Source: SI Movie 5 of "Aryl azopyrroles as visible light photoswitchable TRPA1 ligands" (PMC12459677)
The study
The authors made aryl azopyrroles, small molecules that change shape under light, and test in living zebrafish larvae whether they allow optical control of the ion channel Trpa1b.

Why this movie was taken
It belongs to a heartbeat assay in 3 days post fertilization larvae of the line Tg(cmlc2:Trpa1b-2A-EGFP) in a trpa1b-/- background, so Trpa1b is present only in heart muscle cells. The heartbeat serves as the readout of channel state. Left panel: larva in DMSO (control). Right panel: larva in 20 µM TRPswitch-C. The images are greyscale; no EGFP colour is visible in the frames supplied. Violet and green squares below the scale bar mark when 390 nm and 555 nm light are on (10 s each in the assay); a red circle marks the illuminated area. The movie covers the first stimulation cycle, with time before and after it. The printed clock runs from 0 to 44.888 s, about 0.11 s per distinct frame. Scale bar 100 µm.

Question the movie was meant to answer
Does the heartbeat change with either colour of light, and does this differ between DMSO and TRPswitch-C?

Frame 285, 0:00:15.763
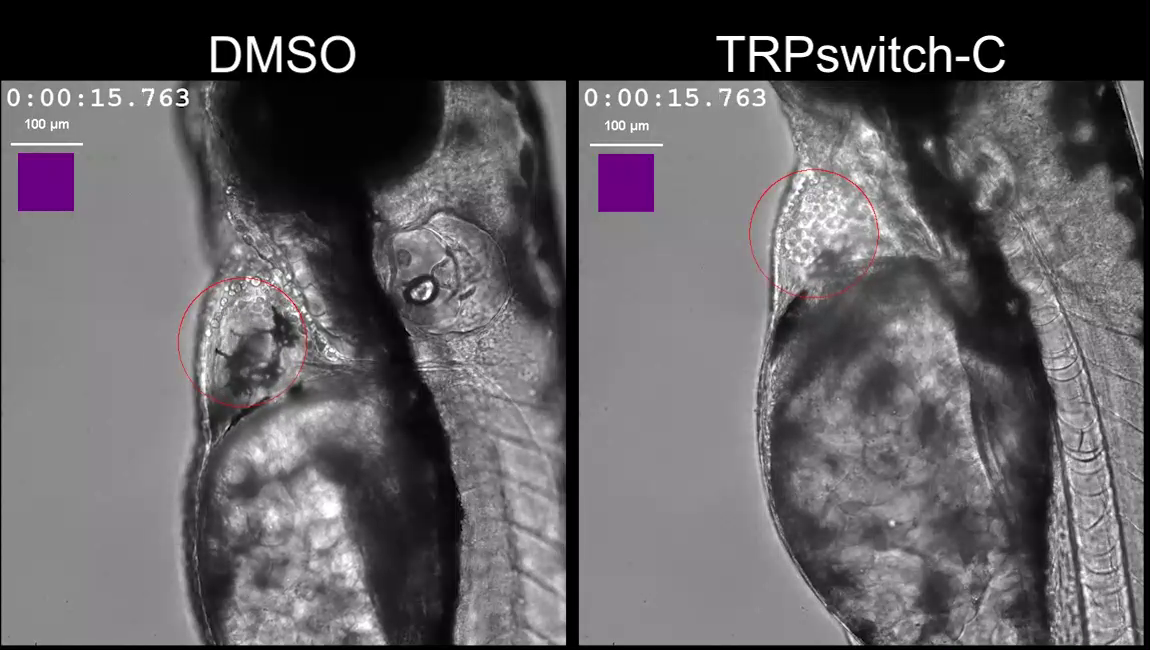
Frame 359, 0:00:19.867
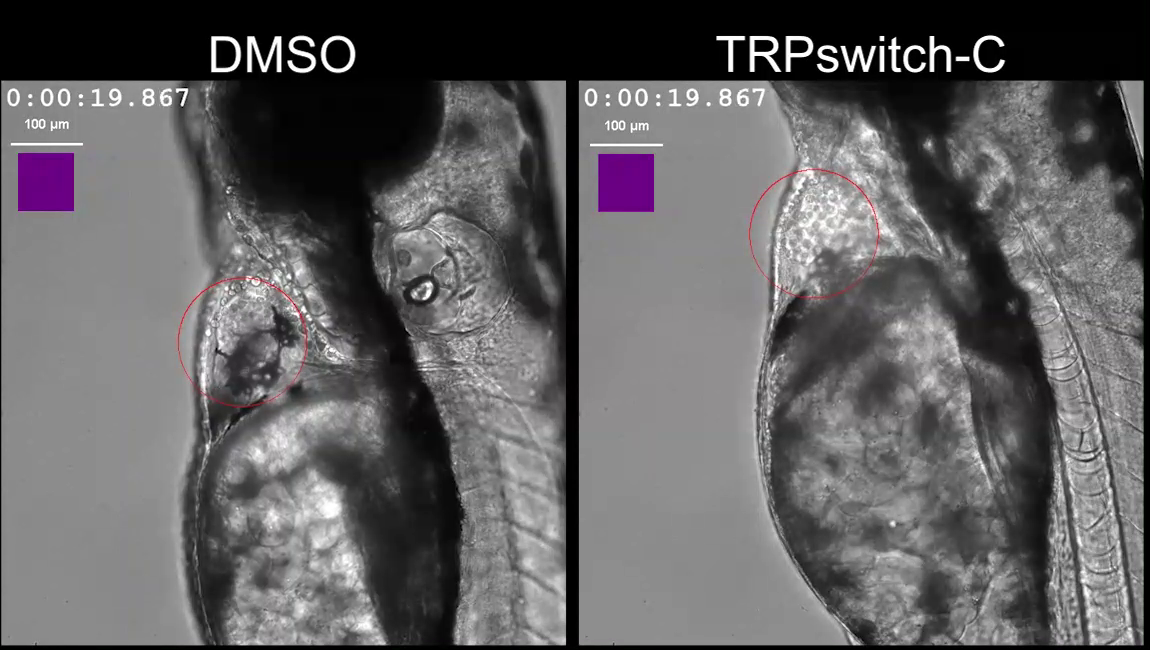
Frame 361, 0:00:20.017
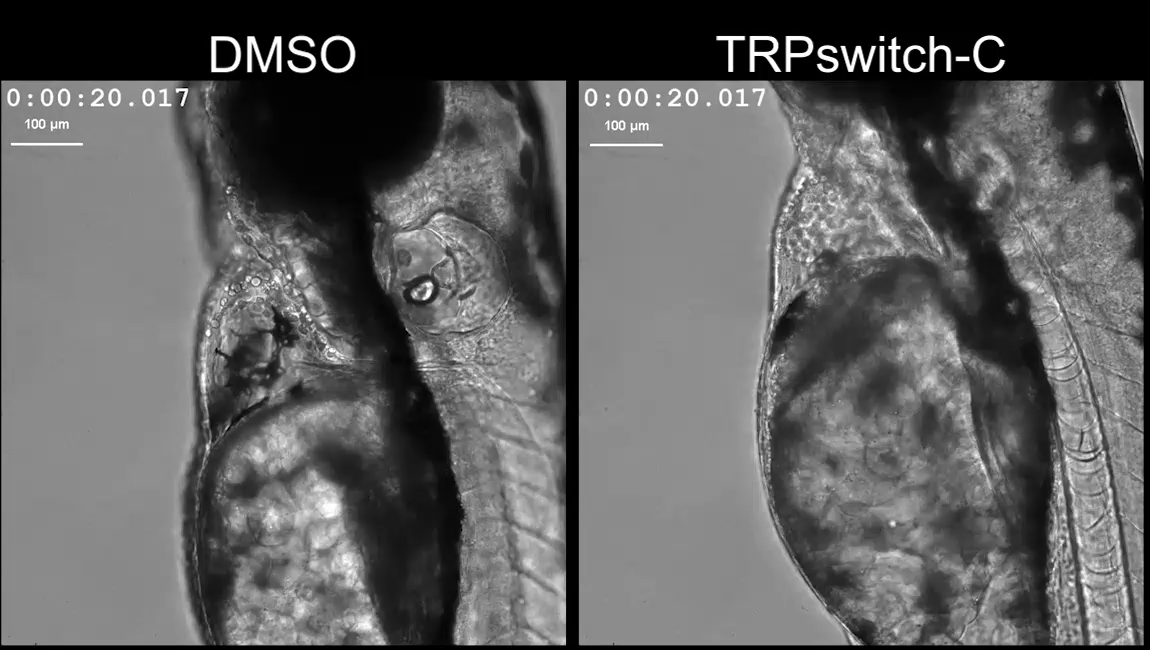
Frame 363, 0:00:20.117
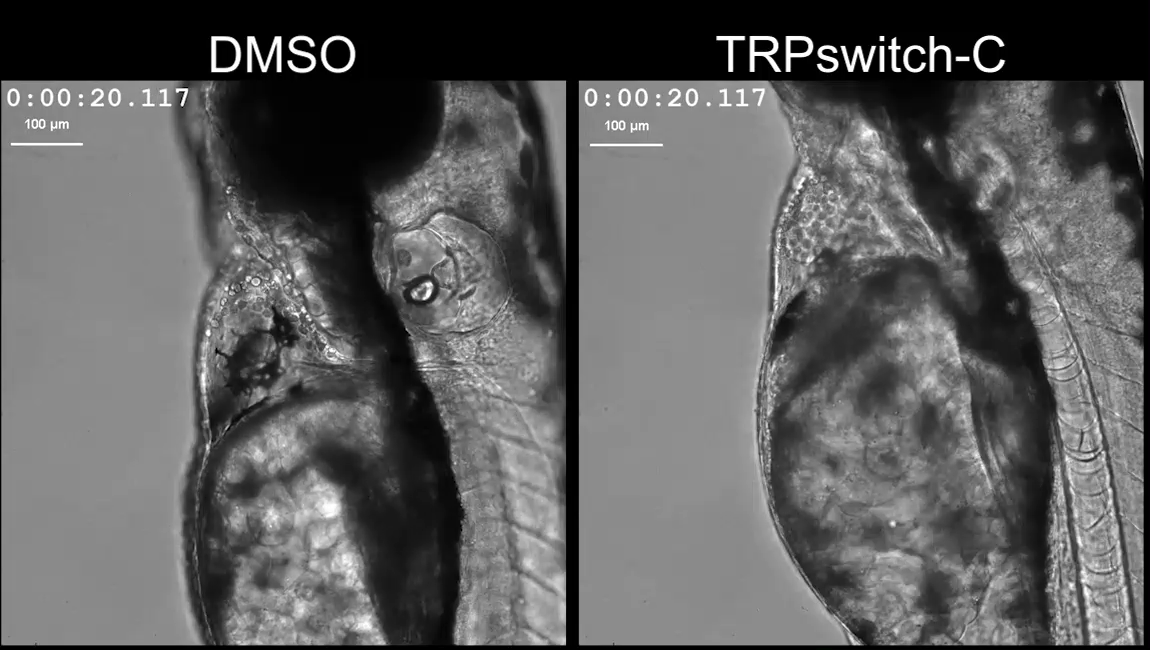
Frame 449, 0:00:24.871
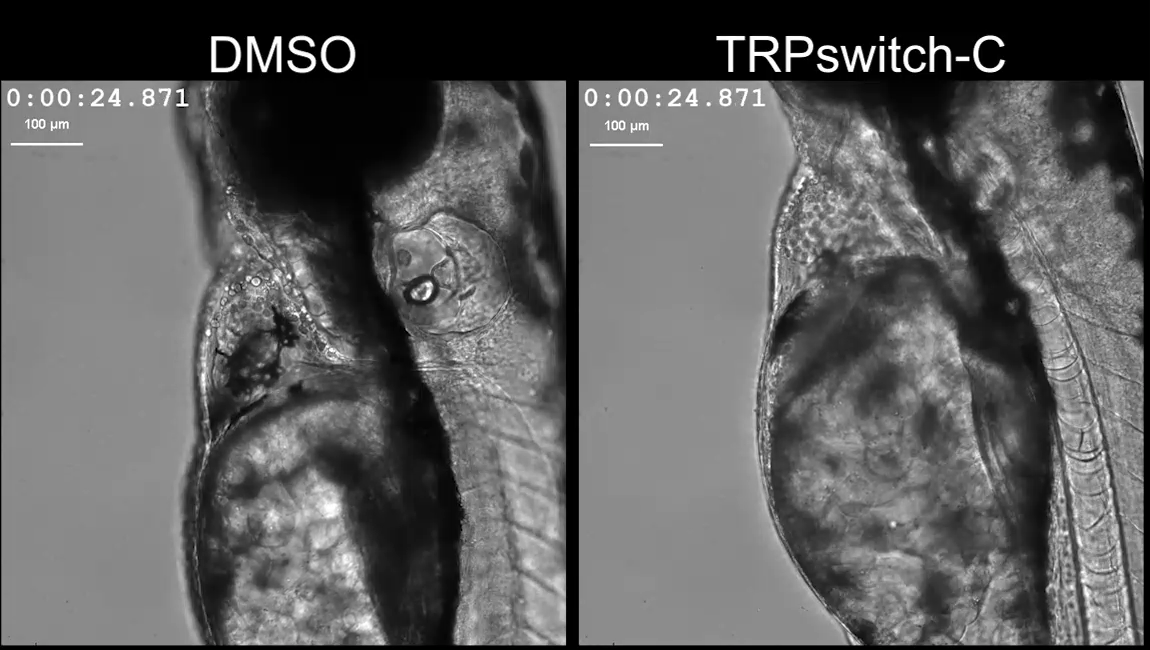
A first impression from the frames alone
One light stimulus has opposite effects in one heart: the main chamber locks while the border tissue beats faster. Seen: the main chamber stays still from about 10.3 to 26.4 s while the border tissue keeps twitching at about 2.3 per second, above the 1.8 baseline, easing to about 2.1 in darkness. Under green, its intervals lengthen to 0.7-0.8 s before the main chamber moves. Known: the cmlc2 (myl7) promoter is active in both chambers, so the divergence is not an obvious result of where the channel is expressed. Inference: the border speeds up with violet and slows with green, so it is probably not simply outside the effect, although partial light coverage is still possible. Three readings fit: a small inward current speeds the pacemaker while a large one locks the ventricle; the depolarized ventricle passes current into a poorly lit atrium through coupled cells; or the chambers differ in channel level or in their ability to repolarize. A simple 'heartbeat stops' readout would miss this.

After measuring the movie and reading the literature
Light locks one heart chamber, speeds its neighbour
In the one drug-treated zebrafish larva filmed, violet light clamped the heart's main pumping chamber shut while the neighbouring tissue that appears to feed it kept beating about 27% faster, and green light slowed that tissue before the pumping chamber moved again.

What could not be tested comes first. This is one treated heart in one light cycle. No chamber is labelled, there is no voltage or calcium record, and the light reaching the border is not known. None of the three other movies shows a heart closely. Cause is therefore inferred.

What is seen is clear, in 1 of 1 treated larva and 0 of 1 DMSO larva. Ventricle and border beat together at 1.80 Hz before stimulation, with no hidden faster rhythm. In violet the ventricle clamps in its shortened shape. The border continues at 2.29 Hz, and at 2.08 Hz in the dark gap. Tracking shows the ventricular tip moving only 0.08-0.22 px at the beat frequency against 0.50-0.87 px at the ventral border, so the ventricle is mostly dragged. Under green the intervals lengthen to 0.67-0.78 s before the ventricle moves. On restart the border jerks first and the ventricular tip fills about 0.1 s later, which suggests atrium or inflow.

The DMSO larva changes by about 5% with either colour and not in the dark, and all rhythmic parts of its heart share one rate.

The simplest account is dose: much current clamps the ventricle, a little speeds the pacemaker. Earlier work with this transgene and optovin found faster beats and, with faster pulses, tetany (PMC5605526). But the evidence for partial light at the border is weak: 41% of strongly beating pixels lie inside the circle, and the ventral border does not brighten. Current from coupled ventricular cells would fit as well, and a real chamber difference remains open.

Stretch by dammed blood is the main mechanical rival. The inflow boundary begins to shift as early as the rate rises, so onset does not exclude it. In green, however, the rate falls while the boundary is unmoved and the ventricle still clamped. Atrial dilation at 48 hpf also left heart rate almost unchanged.

Other observations cut against a simple story. The border's excursion shrinks in late violet, so it is faster but weaker. One optical-flow value and one edge trace disagreed and were discarded for stated reasons.

The paper reports a stopped heartbeat, plots ventricle width and counts beats by hand (Fig. 6; SI pages 27-28; text). It mentions neither atrium nor acceleration. What is left as new is both outcomes at once in one heart, reversed by green. The authors' three-cycle recordings of several larvae would test repeatability; moving and titrating the spot would test cause.

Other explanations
1) True chamber difference in channel level or calcium handling: possible, but light was not even; 20%. 2) Stretch of atrium/pacemaker by blood backing up. For: the inflow/yolk boundary starts to shift by 10.6 s (44 to 38 px, then 35 by 11.6 s), as early as the first short interval, so onset timing does not exclude it. Against: in green the boundary stays at 34 px until about 26.2 s and the ventricle is still clamped, yet the interval has already lengthened to 0.67-0.78 s; atrial dilation at 48 hpf gave little heart-rate change, though adults respond and 3 dpf is unsettled (PMC10060984). 18%. 3) Light heating or frame-timing change: DMSO changes about 5% with both colours and not in the dark; predicts neither dark persistence nor green slowing; 3%. 4) Passive border motion or another structure: border moves 4-7 times more than the ventricular tip and leads its filling on restart; 6%. 5) Hidden atrial rhythm behind partial block: no 2.3 Hz at baseline; 3%. Sensory reflex: trpa1b absent outside the heart and larvae anaesthetised; negligible.

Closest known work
Nearest: PMC5605526 (opened): same cmlc2:Trpa1b-2A-EGFP transgene, optovin, violet pulses on the atrium at 2 dpf after ivabradine; heart beat about twice the pulse rate, tetany at 3 Hz, both ascribed to sustained cation influx. Same: acceleration and clamp from this channel in this organ. Left as new: both at once in different parts of one heart, persistence in darkness and slowing by green before the ventricle restarts. PMC10435232 (opened): cation channelrhodopsins arrest the zebrafish heart through depolarization; whole-heart luminosity readout; occasional transient tachycardia with another tool; no chamber split in passages read. PMC10060984 (opened): stretch rival. PMC7283495 (opened): nothing relevant in passages read. PMC12459677 (source): ventricle only. The original TRPswitch paper (source ref. 10) was not found in the search and not read, so it may already show this.

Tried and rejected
Codec jumps (1 Hz); hidden 2.3 Hz atrial rhythm at baseline; active ventricular micro-beats (tip 0.08-0.22 px); light alone (DMSO about 5%); a similar split in DMSO (none); stretch at onset could NOT be rejected, only in green. Discarded measures: optical flow in and beside featureless background, including its dark-phase tip value; dorsal edge detector late in violet and in dark; lower yolk-side signal during violet. A last literature search was refused, quota spent.

